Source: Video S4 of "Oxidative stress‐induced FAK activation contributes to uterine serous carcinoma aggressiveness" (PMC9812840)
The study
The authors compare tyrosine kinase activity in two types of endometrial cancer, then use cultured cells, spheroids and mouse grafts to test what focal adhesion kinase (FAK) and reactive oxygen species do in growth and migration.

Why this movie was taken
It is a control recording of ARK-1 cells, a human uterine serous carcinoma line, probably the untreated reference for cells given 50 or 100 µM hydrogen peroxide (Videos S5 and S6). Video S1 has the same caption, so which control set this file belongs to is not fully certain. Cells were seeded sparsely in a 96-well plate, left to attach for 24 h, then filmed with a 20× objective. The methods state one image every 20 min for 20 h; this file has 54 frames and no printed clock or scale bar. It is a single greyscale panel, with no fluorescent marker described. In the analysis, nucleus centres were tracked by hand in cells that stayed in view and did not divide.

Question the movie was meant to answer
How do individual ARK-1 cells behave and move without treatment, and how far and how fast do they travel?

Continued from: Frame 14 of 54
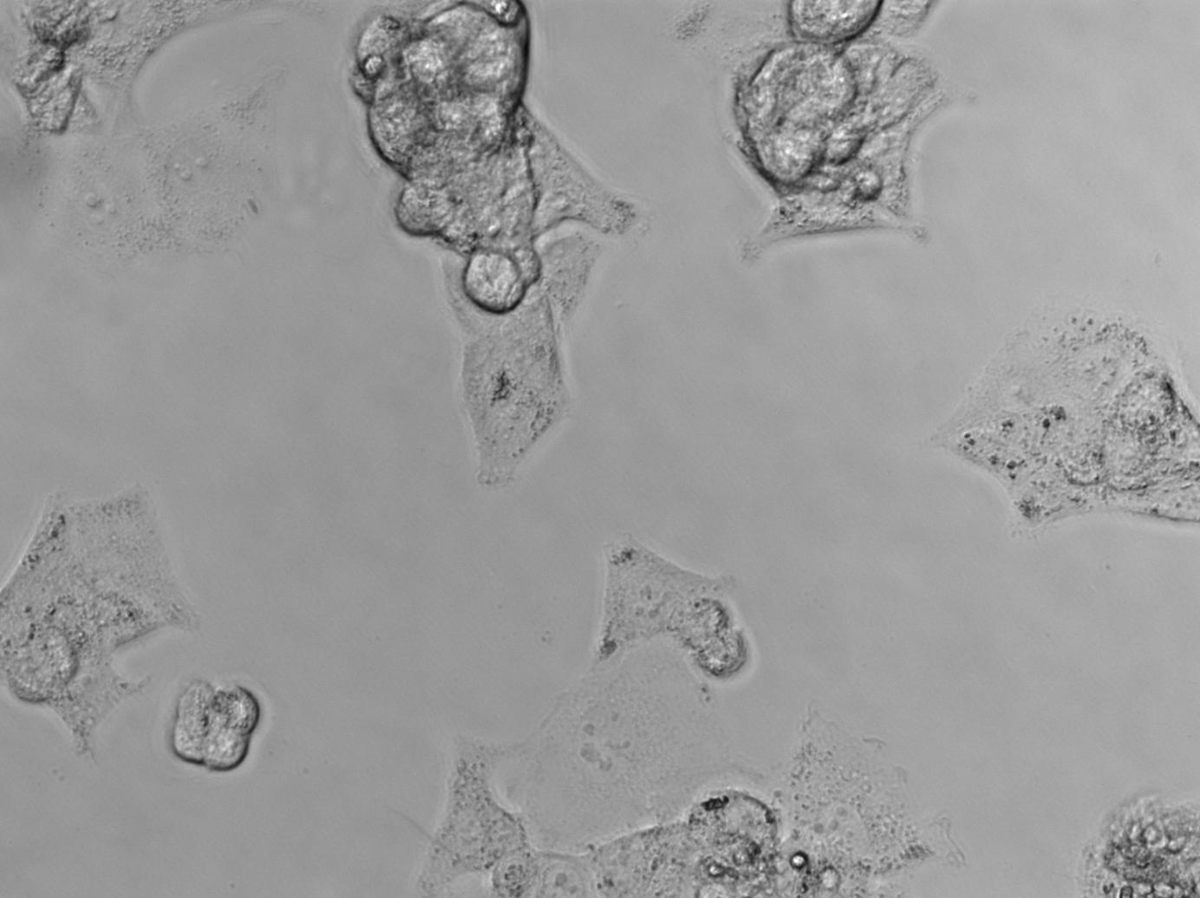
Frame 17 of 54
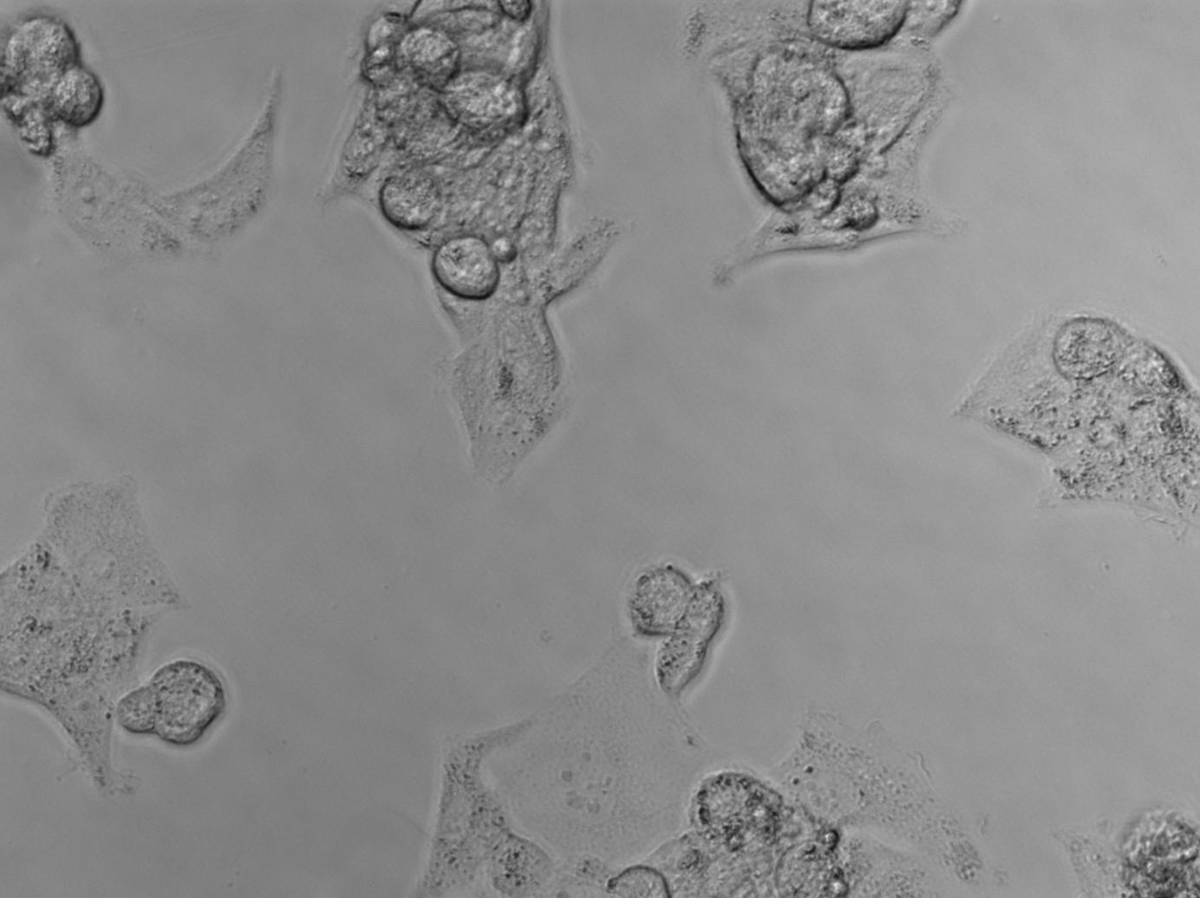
The lower-left rounded cell stays off the plastic without sorting into two matching daughters. Its lobes merge and rearrange over about 40 minutes, and it is now one large round body with a small side lobe touching its neighbour. Blebbing cortical contraction, furrow regression or a very unequal division would all fit, and the side lobe could also be the small separate cell suspected earlier.

Adhesion loss remains abrupt elsewhere. Of the arching pair, the spread partner gives up its anchors and becomes a sphere in the last interval, while the other is now elongated with a pointed tip. At the upper left, a spread sheet recoils into rounded lobes within one interval, and the flat cells beside it narrow into a tensed crescent.

The central cluster instead settles outward, extending thin sheets on both flanks as its bulk flattens. Beside its tail, a cell extends a ribbed lamella, probably actin-supported, that soon narrows to a finger. The right-hand group contracts, then partly re-spreads with a ragged edge, leaving one rounded cell.

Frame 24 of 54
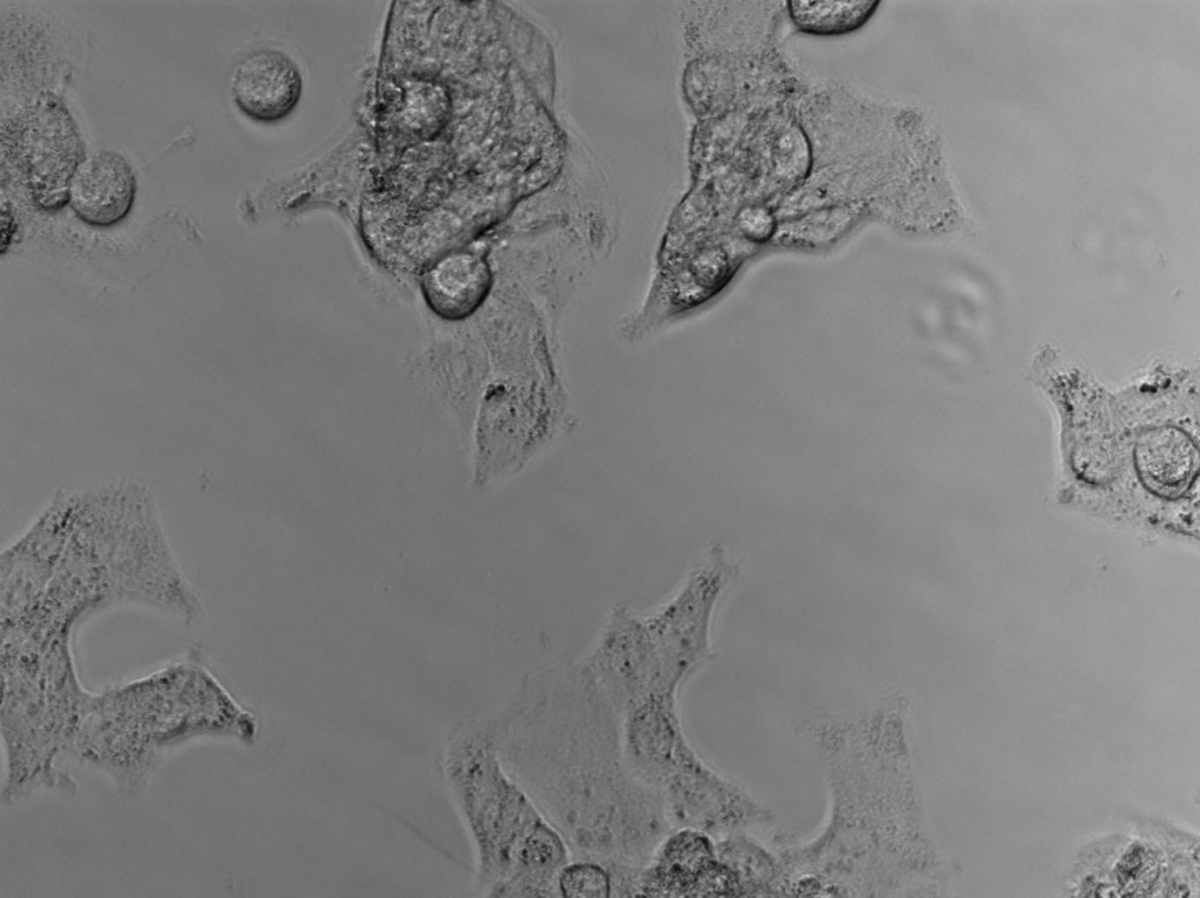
Re-spreading dominates over these roughly 140 minutes, but two anchored sheets fail abruptly. In the lower left, the large rounded body flattens into a pointed cell within one interval. Where its side lobe touched down, a thinner granular body spreads with its own margin and an apparent nucleus, lying between the pointed cell and the older neighbour; the border between them blurs later, as a curved gap forms beside them. The lobe was therefore probably a cell, either an unequal daughter or a small cell already stacked there, which makes furrow regression less likely. The arching pair also recovers: its sphere blebs, then spreads until both cells lie flat, arguing against lasting damage.

At the upper left, the outer crescent cell narrows to a spindle before its link to its partner breaks; both become spheres with thin fibres left behind, while the adjacent clump spreads. Lost anchorage could have let cortical tension round them, as partial adhesion loss does in other interphase cells [PMC10165398], but mitotic rounding leaves similar fibres. The right-hand group likewise recoils suddenly, then rebuilds thin protrusions around sharply outlined round bodies, perhaps overlying or engulfed cells.

The central cluster flattens into a smooth-edged mass as individual outlines fade, suggesting stronger cell–cell cohesion. Most cells still change shape more than they travel.

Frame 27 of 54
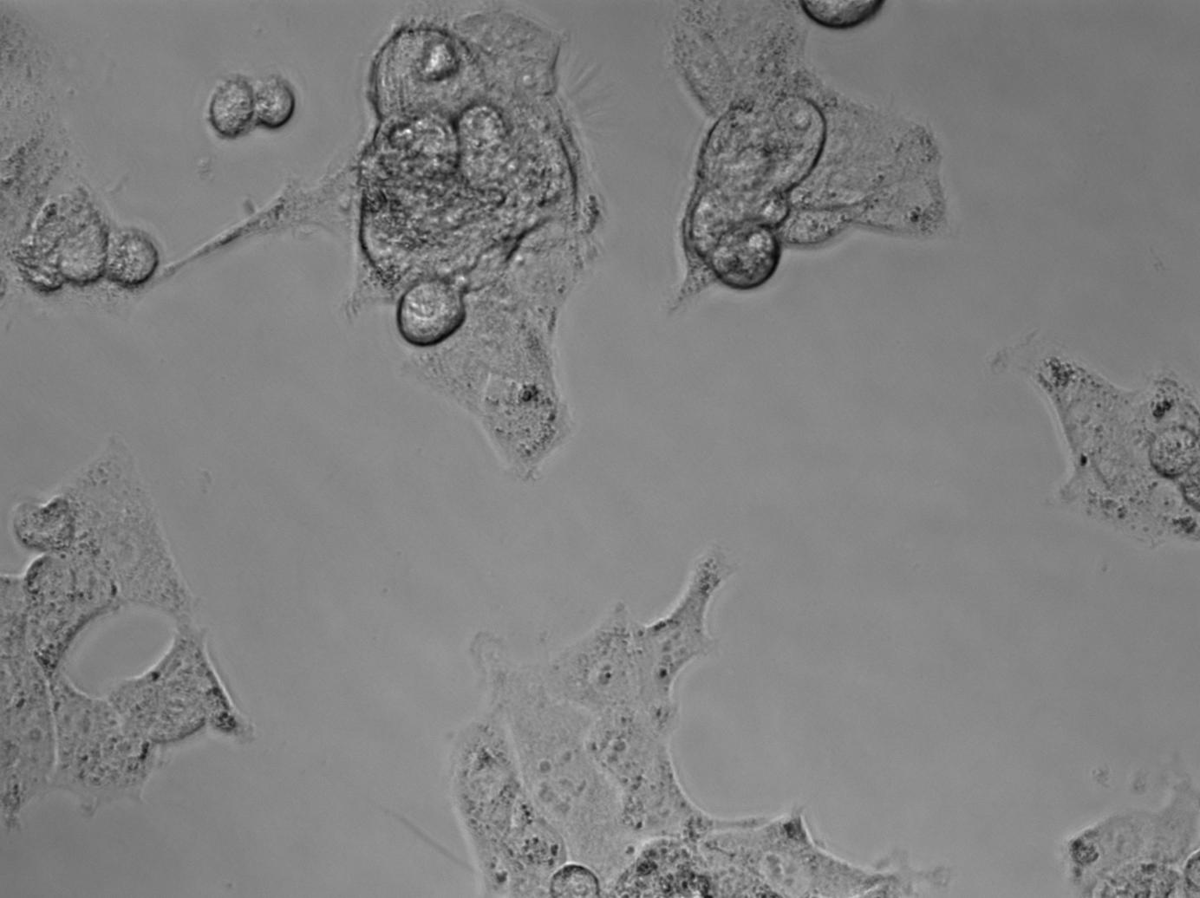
The lone upper-left sphere completes a clear division: it elongates, then within about 20 minutes becomes two similar round bodies joined at a waist. Its earlier rounding was therefore mitotic, not simply a result of lost anchorage. Its former partner now lies as a smaller sphere against another rounded body, so it may have divided too, though overlap with the clump hides any furrow.

Nearby, a very thin lamella advances from beneath the upper-left clump until it meets the central cluster's flank sheet, whose tip hardly moves. Within about 20 minutes the joined sheets are drawn into a straight strand, suggesting new adhesion followed by actomyosin tension. The cluster's smooth mass splits into domed bodies again, which weakens my idea of lasting stronger cohesion.

Anchors elsewhere fail quickly. The upper-right clump's pointed end recoils into a sphere in the last interval, and the flat lower-centre cell narrows to a point before collapsing into a low strip. In the lower left, by contrast, cells meet and enclose their gap within a smooth rim, probably through protrusion and adhesion.

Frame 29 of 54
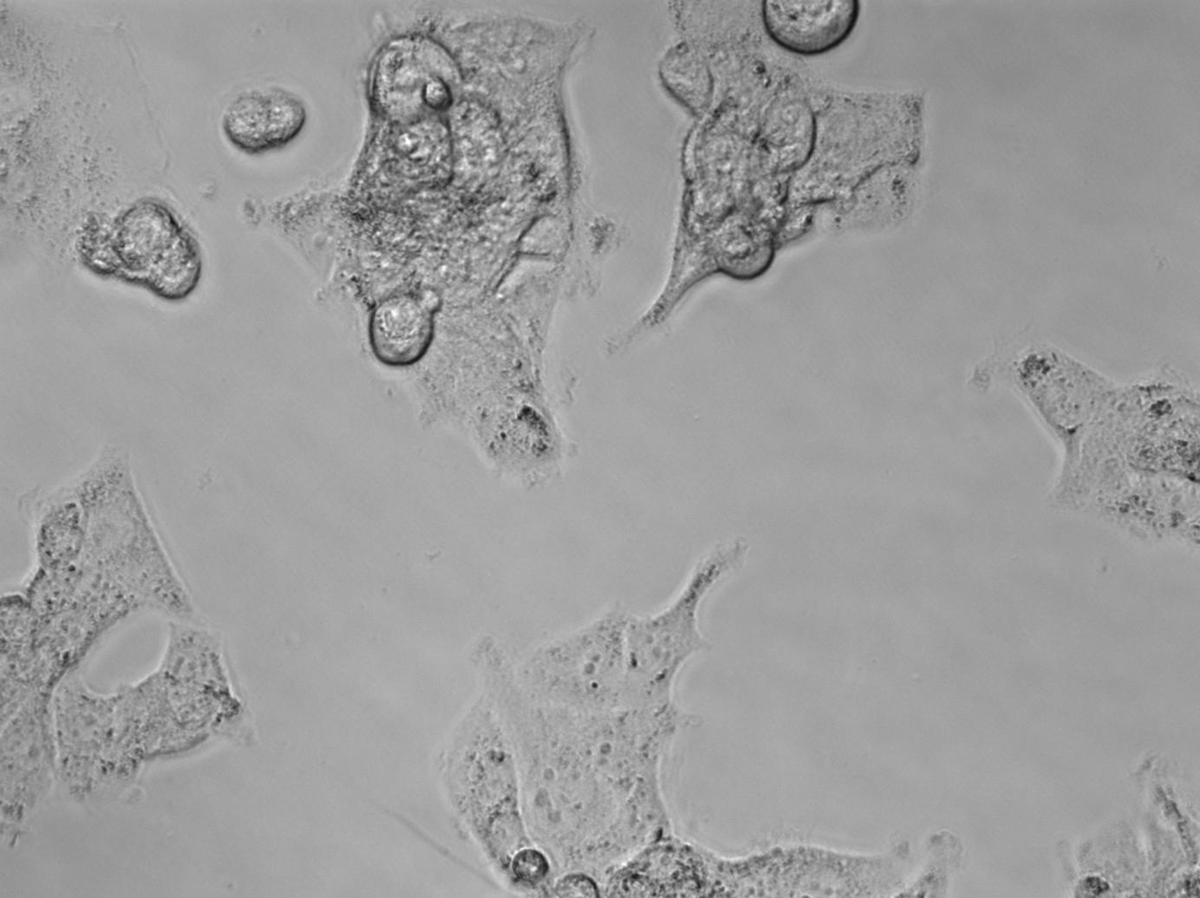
The central cluster loses its tether to the upper-left clump within about 20 minutes. The straight strand lets go at its tip and springs back to a short wedge, which then flattens with a frayed, granular edge. Tension had probably outgrown the adhesion there. The clump also shifts toward the cluster and rounds into a compact mass, as expected if the strand pulled it or its own outer attachments failed.

The recently divided pair stays together, but its deep waist fills until only a faint cleft remains. Daughters pressing together as cortical tension falls would explain this; furrow regression is still possible, so completed division is less certain than I wrote.

Other cells regain ground. The upper-right clump's rounded end sends out a long tapered process, making its recoil brief, and the collapsed lower-centre strip passes through a taut edge before broadening. In the lower left, the enclosed gap narrows as surrounding cells flatten. A small dark sphere now sits on a flat lower-centre cell, perhaps a vacuole or cell fragment.

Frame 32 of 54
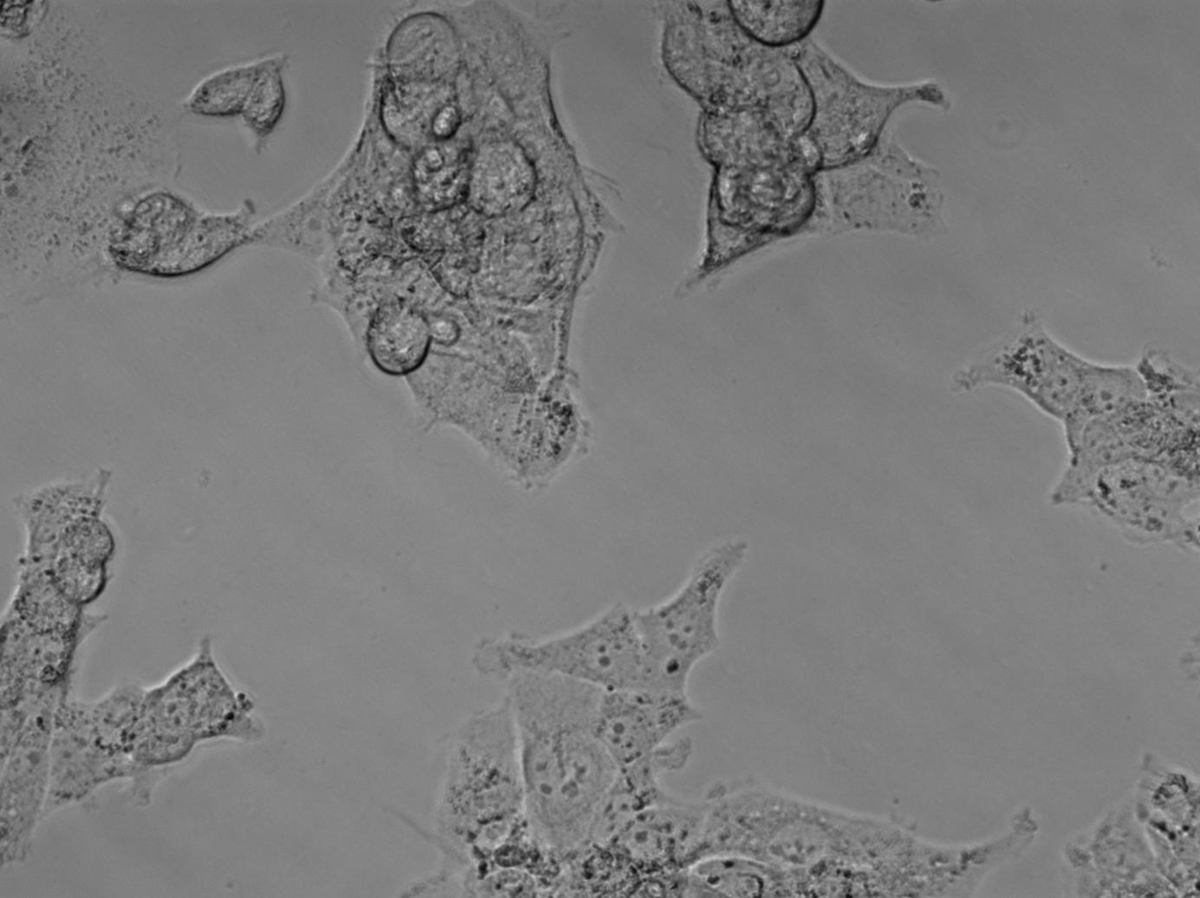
The cluster and the upper-left clump rebuild the bridge they lost. The clump first flattens and puts out fine protrusions, then extends a process that meets the cluster's wedge; about 20 minutes later the link has narrowed and the clump is drawn out along it, suggesting new adhesion followed by contraction.

The divided pair now separates into two tapered bodies with a clear boundary and pointed tips. Daughters re-spreading on the plastic fit this well, so completed division is favoured again over furrow regression.

In the lower left, the cell rimming the enclosed gap loses its far anchors within one interval and rounds against its neighbour, reopening the gap. It stays spherical for two images, then becomes two-lobed. This is probably mitosis, but the earlier ambiguous cleft argues for waiting to see two lasting daughters.

The upper-right clump pulls one flank into a tensed arm while its lower sheet holds. The lower-centre strip extends a tapered process as neighbouring nuclei barely shift.

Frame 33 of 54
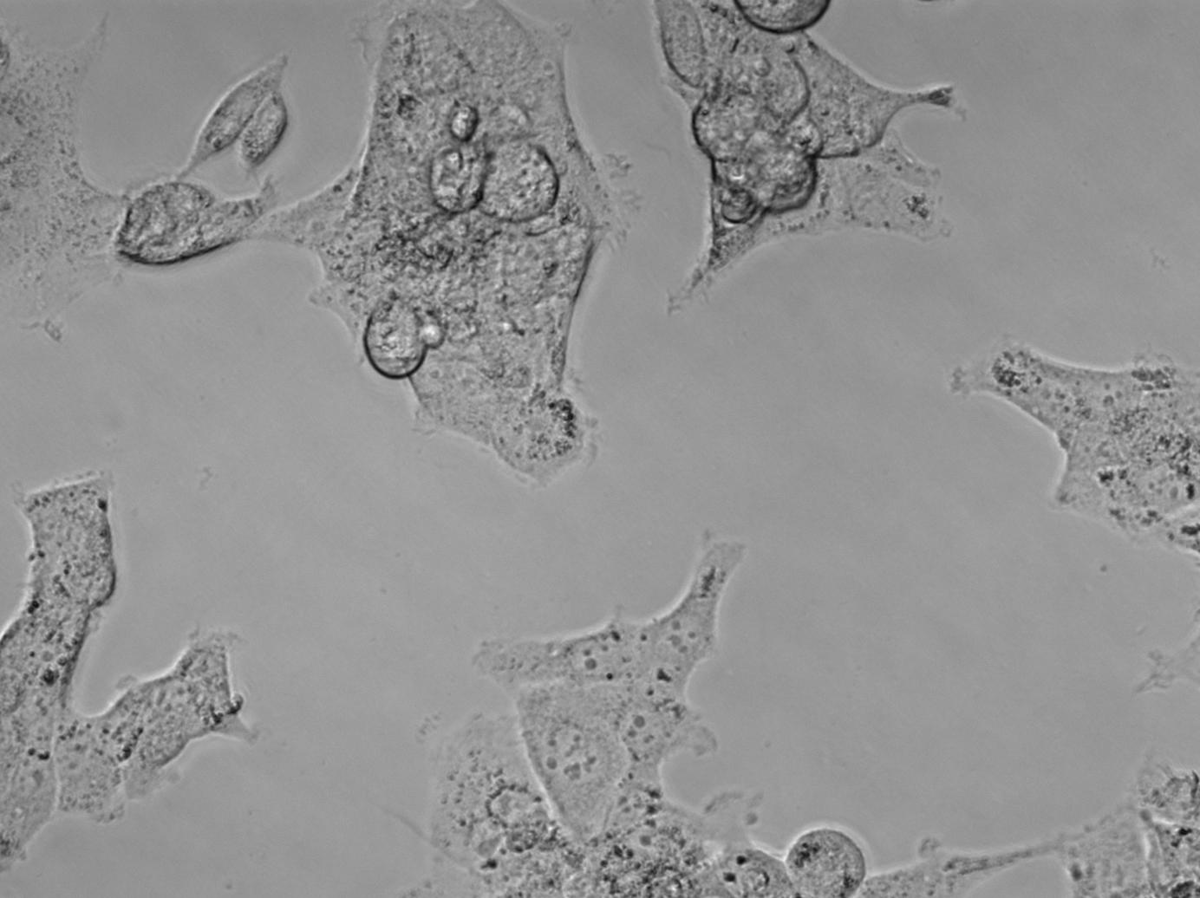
Re-spreading dominates this interval, but one cell rounds abruptly. In the lower left, the two-lobed body flattens into the sheet within about 20 minutes. That speed is possible for re-adhering daughters, but two separate cells cannot be made out, so my "probably mitosis" is weakened and reversible blebbing retraction is equally plausible.

The divided pair at the upper left, by contrast, lengthens into two spindles with a clear boundary, and one sends a process to the clump below, further supporting completed division. The faint flat cell beside that clump draws its margin into a concave arc ending at the clump, probably tension borne by a new contact. Several domes on the central cluster sink into its sheet, while others persist.

Along the lower-centre strip, a smooth sphere appears where the sheet was flat, and the tapered process beyond it now reaches the lower-right group. Mitotic rounding or adhesion loss could explain the sphere; a furrow would decide.

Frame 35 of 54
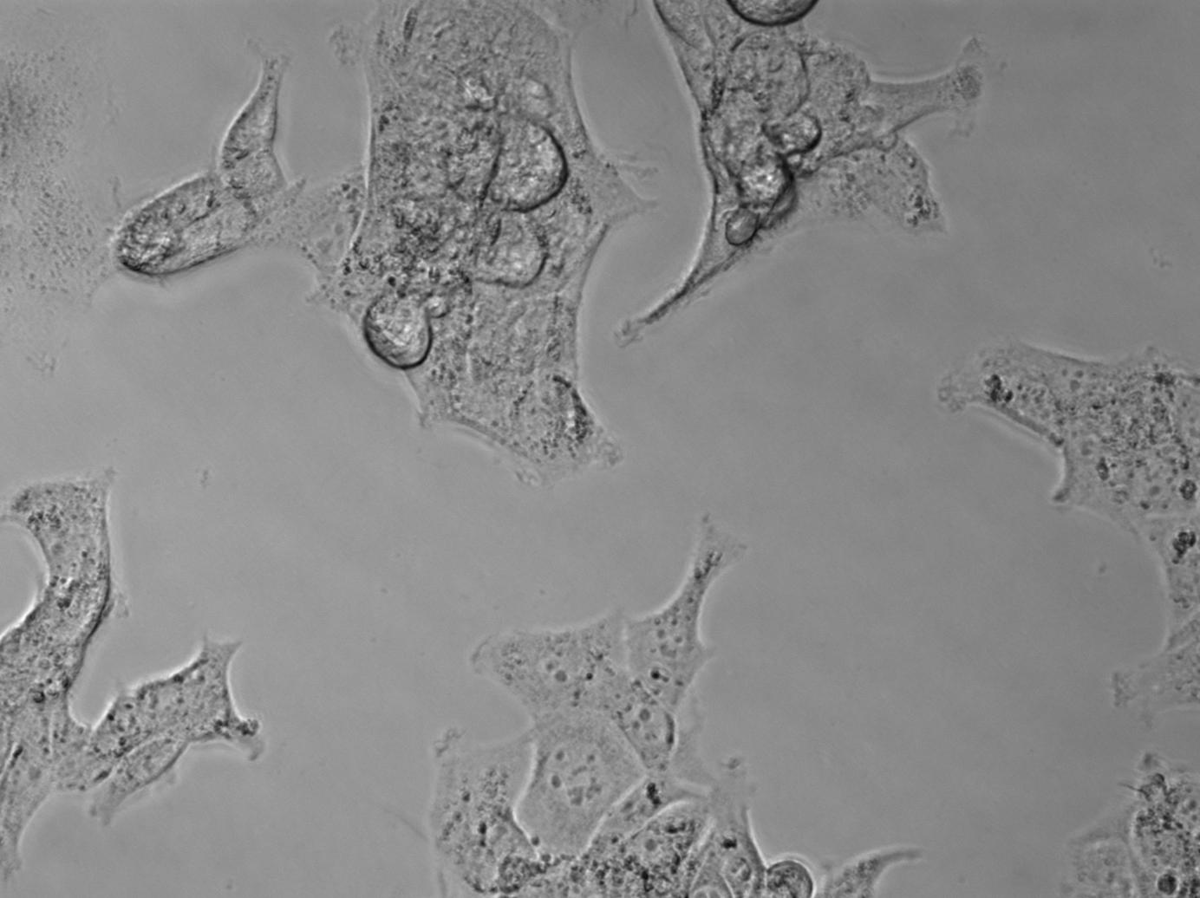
Contacts between ARK-1 groups are being made and broken over these roughly 40 minutes. At the upper left, the divided pair draws close, then lies end to end, with the lower daughter against the clump below. The process sent there probably adhered and pulled it in, so this short journey joins cells rather than dispersing them. Two distinct post-division bodies persist, strengthening completed division.

The opposite happens beyond the lower-centre strip. Its link to the lower-right group thins to a taut strand, then parts, leaving a short tapered tongue and a ragged, thickened group, as expected if tension outgrew adhesion. The sphere beside it stays round for another image, then appears smaller near the field edge; no furrow shows, so mitosis remains undecided.

The upper-right clump lengthens its lower process and broadens its right arm's tip, probably gaining anchorage as several domes flatten. The right-hand group extends down to a neighbour, while the lower-left column's outer margin recoils into an arc.

